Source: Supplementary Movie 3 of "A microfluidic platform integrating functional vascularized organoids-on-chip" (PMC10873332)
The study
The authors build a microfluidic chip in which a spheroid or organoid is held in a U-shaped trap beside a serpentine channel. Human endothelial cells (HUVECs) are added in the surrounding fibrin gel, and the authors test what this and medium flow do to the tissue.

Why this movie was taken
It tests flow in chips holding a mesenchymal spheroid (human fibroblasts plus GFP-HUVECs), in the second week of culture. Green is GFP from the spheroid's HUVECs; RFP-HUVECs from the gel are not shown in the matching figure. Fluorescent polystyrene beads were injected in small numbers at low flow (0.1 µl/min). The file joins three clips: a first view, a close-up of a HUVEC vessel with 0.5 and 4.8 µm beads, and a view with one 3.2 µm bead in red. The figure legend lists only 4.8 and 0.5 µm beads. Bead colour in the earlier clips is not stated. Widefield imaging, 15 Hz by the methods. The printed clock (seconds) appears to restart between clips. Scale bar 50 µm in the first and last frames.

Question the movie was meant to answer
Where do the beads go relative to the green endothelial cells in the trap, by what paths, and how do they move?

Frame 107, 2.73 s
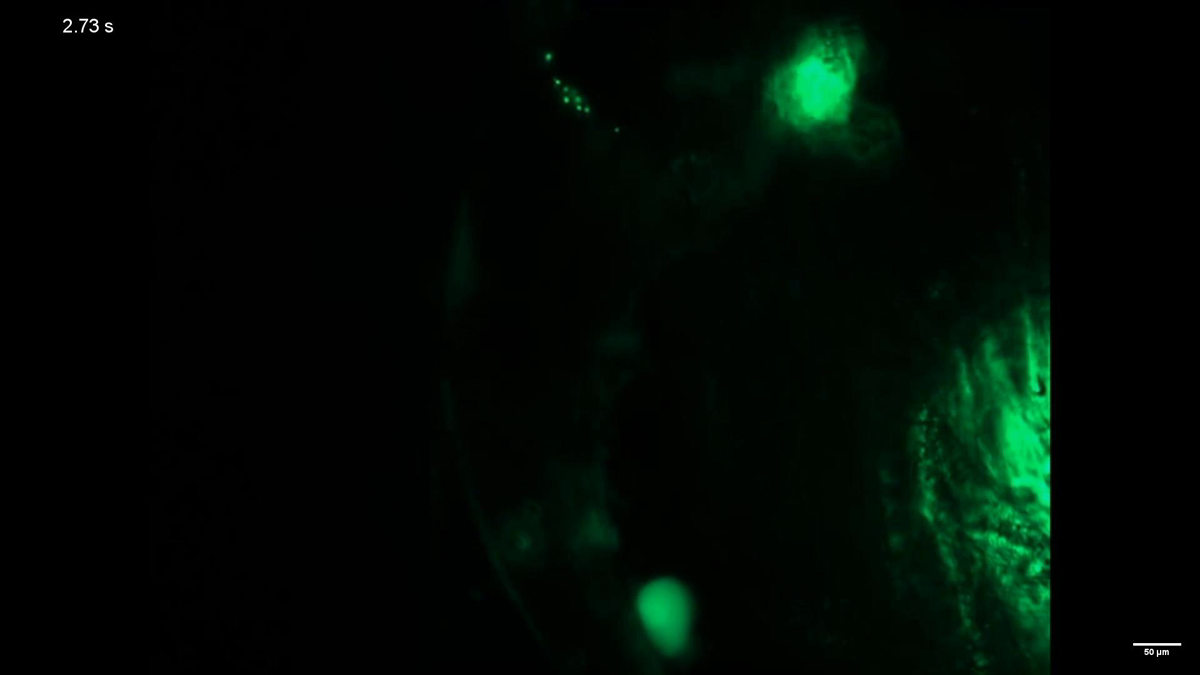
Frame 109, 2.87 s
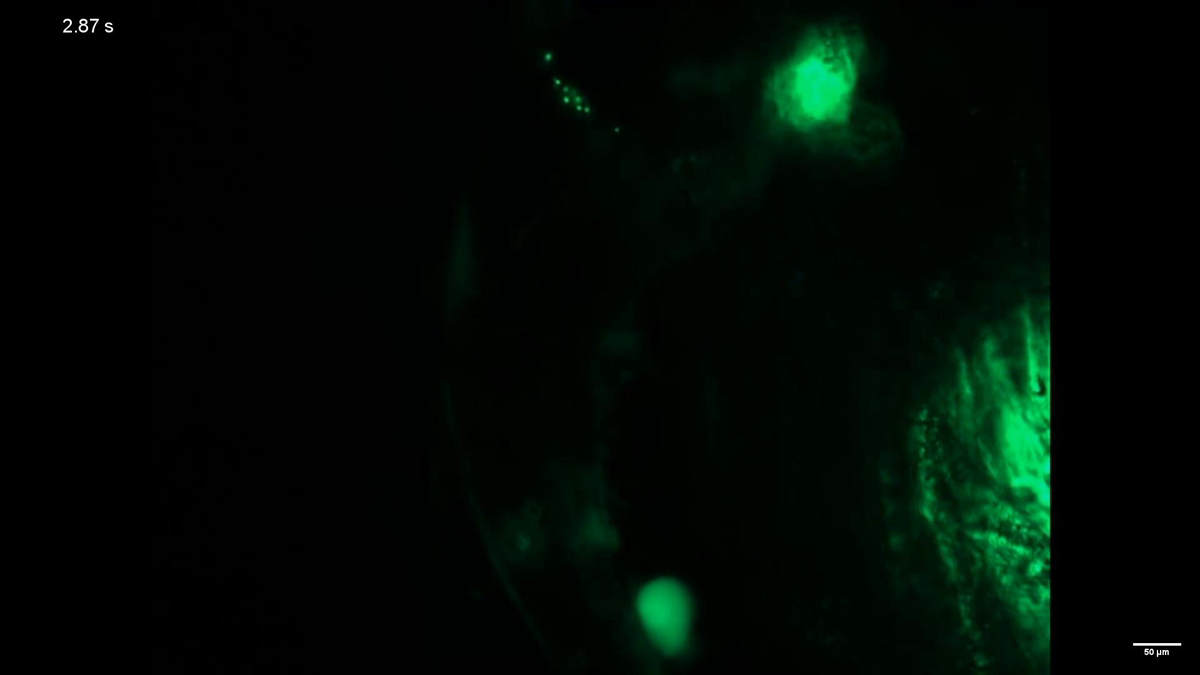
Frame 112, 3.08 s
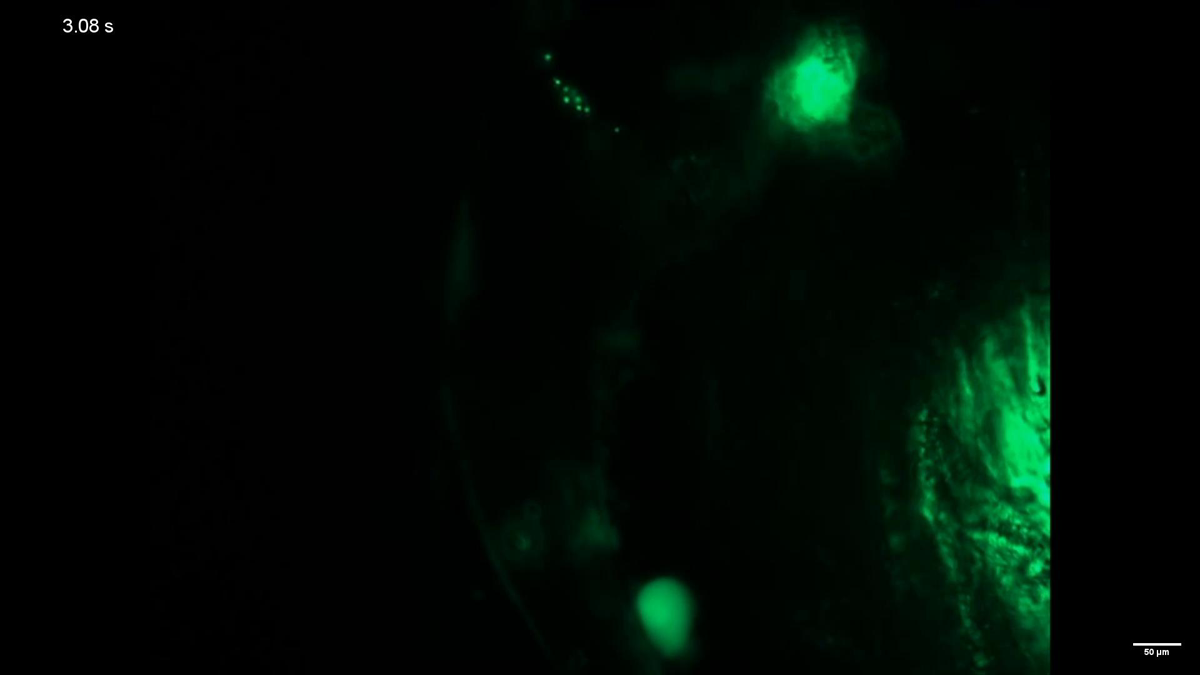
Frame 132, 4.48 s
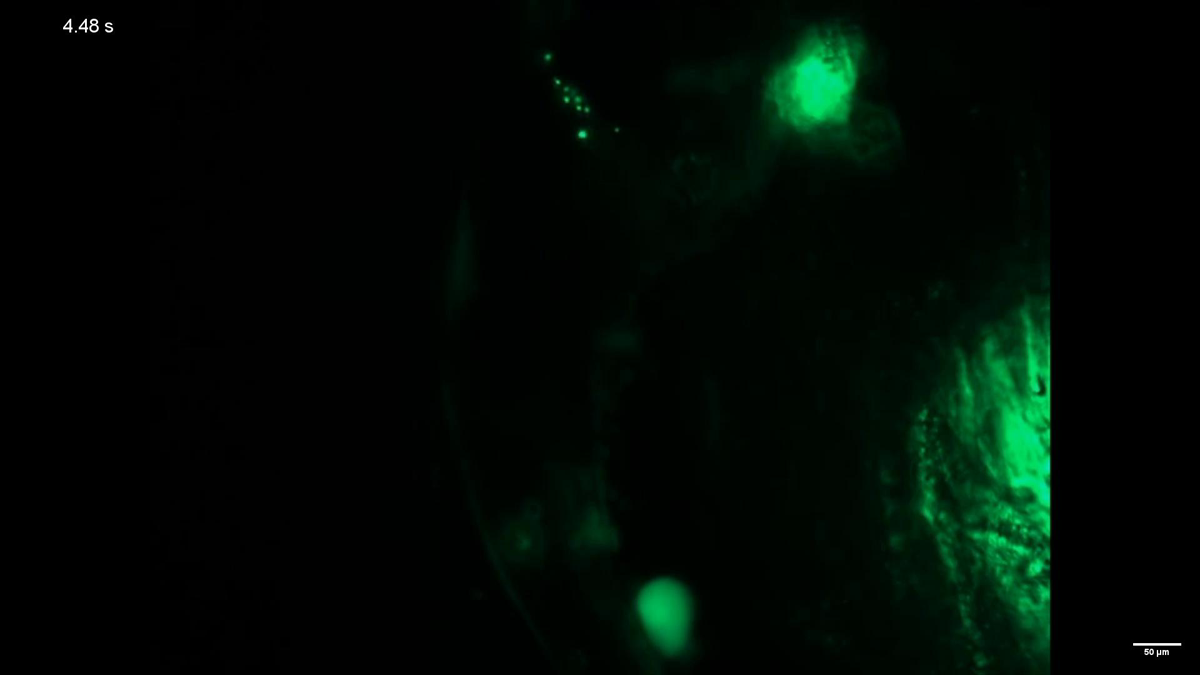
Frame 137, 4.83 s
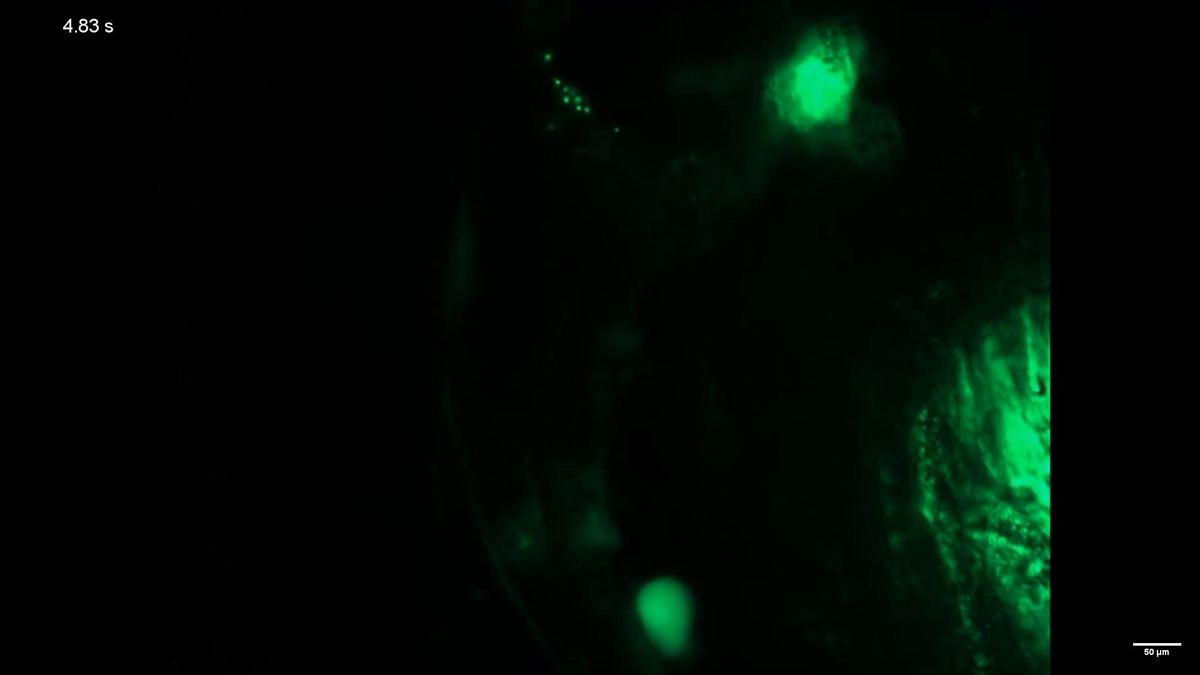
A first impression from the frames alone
Each large bead's exit is followed about 0.35 s later by a deep flash in the same place, suggesting a return loop at another depth. Seen: large beads leave past the oval body at 2.66 s and 4.76 s. A diffuse glow lights the same lengthwise striations at 3.01 s and 5.11 s, while the textured and oval bodies do not brighten. Inference: the vessel may turn back at another depth, so the same bead returns out of focus with a repeatable transit time. The first glow shifted against the bend's flow direction, which fits a hairpin. Alternatives are a neighbouring branch fed by other beads, or a recirculating eddy that brings one bead round repeatedly. There are only two events.

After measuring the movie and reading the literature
Beads double back through a hidden vessel loop
In one lab-grown tissue with its own blood vessels, all three large beads seen flowing down the tissue's edge were followed by a blurred flash on the inner side of their path, best explained by the vessel making a U-turn at another depth; the paper's figure stops drawing the bead's path at the turn.

The first reader saw a blurred flash after each large bead left a close-up view and guessed that the vessel turns back at another depth. There is no z-stack or lumen stain, so depth and tube cannot be proved here. Within that limit, 3 of 3 large beads in one tissue fit the guess.

In the close-up, two large beads pass, in frames 104-106 and 133-136. Two glows follow, in frames 110-111 and 141, each peaking five frames after the bead was last seen. No other frame shows a comparable broad brightening. Random pairing is unlikely (p about 0.0025, or 0.035 if the delay is not fixed in advance), but two events remain few. The two glow images match at r = 0.97.

The better evidence is in the first clip of the same file, which shows the same vessel about three times smaller. A single bead runs down the left flank in focus and reaches (419,461) in frame 14. In frame 15 it is replaced by a blurred streak extending up from that point, and in frame 16 by a wider blur inside the tissue at (602,405). Its width grows from about 13 to 19-32 and then 24-41 pixels, though not steadily. The bead is not seen again, which argues against an eddy, and no other large bead is in view, which argues against a separately fed branch. Two registrations, by landmarks and by image correlation, agree within a few pixels and place the close-up glows on the inner side of the descending limb, above the frame 15 streak.

Some points do not fit neatly. The glow positions do not join smoothly to the last blur in clip 1, so part of the route is unknown. Upward movement of the close-up glow was seen in one of two events. Figure 2h contains bead positions missing from clip 1, so frames were probably omitted, and the 0.35 s delay is not a transit time. I put a return limb in this vessel at about 83%.

The paper draws the descending track in Figure 2h, ending at the turn, and does not draw the blurred return. Its perfusion section does not mention one. Winding vessels at several depths are expected in self-organised beds, and bead perfusion of such beds is known. What is new is small: the onward route of beads in one published vessel. The lesson is practical: a track that stops where focus is lost can make an inward-turning vessel look like a path along the tissue edge. Refocusing on the glow, or a z-stack with a lumen stain, would settle it.

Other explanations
(a) Neighbouring branch fed by other beads (9%). For: in clip 2 the turn is off field, and only 2 events. Against: 2 of 2 pairing with equal delay (p 0.0025 to 0.035), and in clip 1 no other large bead in view and the blur starts where the bead was last in focus.
(b) Same bead, but escaping into gel or a tissue gap at the turn (4%). For: no lumen stain. Against: fast directed motion, nearly the same glow in 2 of 2 events.
(c) Optical ghost or wall reflection (3%). For: authors note reflection from channel walls. Against: in clip 1 the turn is in view and the in-focus bead is absent when the blur appears.
(d) Eddy bringing one bead round (1%). For: the two clip 2 beads are about 30 frames apart. Against: no large bead 30 frames earlier, none returns in clip 1, Re 0.001-0.1.
(e) Flicker, splice or codec fault (<1%). Against: local, paired, other objects steady.

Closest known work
Nearest opened: PMC10873332 (source), the same vessel and bead experiment. Same: descending limb and perfusion. New: the return positions after the turn.
PMC3514279 (opened, passages only): multi-layered 3D capillary beds with random sprouting paths, perfused by 1 µm beads. Same: perfused self-organised vessels at several depths. Differs: no single bead followed through a turn in the passages read.
PMC9519670 and PMC7787972 (opened; keyword search for beads or particles found nothing): perfused vascular beds.
PMC4557086 (abstract only): depth of a bead from its out-of-focus image; same optical principle.
PMC8917159 (abstract only): modelled cell flow in winding capillaries.
Seven searches found no report of this; titles and abstracts only, so not exhaustive.

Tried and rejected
Colour as source marker: one display curve. Lasting brightening of the GFP cell as a lodged bead: no shift, weak match to the glow (r 0.23-0.29), similar small step in clip 1 fades at frame 23; unresolved. Speed in clip 2: not quoted, since the same 50 µm bar is printed on clips about 3x apart in magnification. Steady widening of the blur with distance: only partly met. Movie 4 tracking: no comparable blurred return in its single-bead clip; its second clip was too noisy. One analysis ran out of memory and was redone. Earlier draft said eight searches; it was seven.

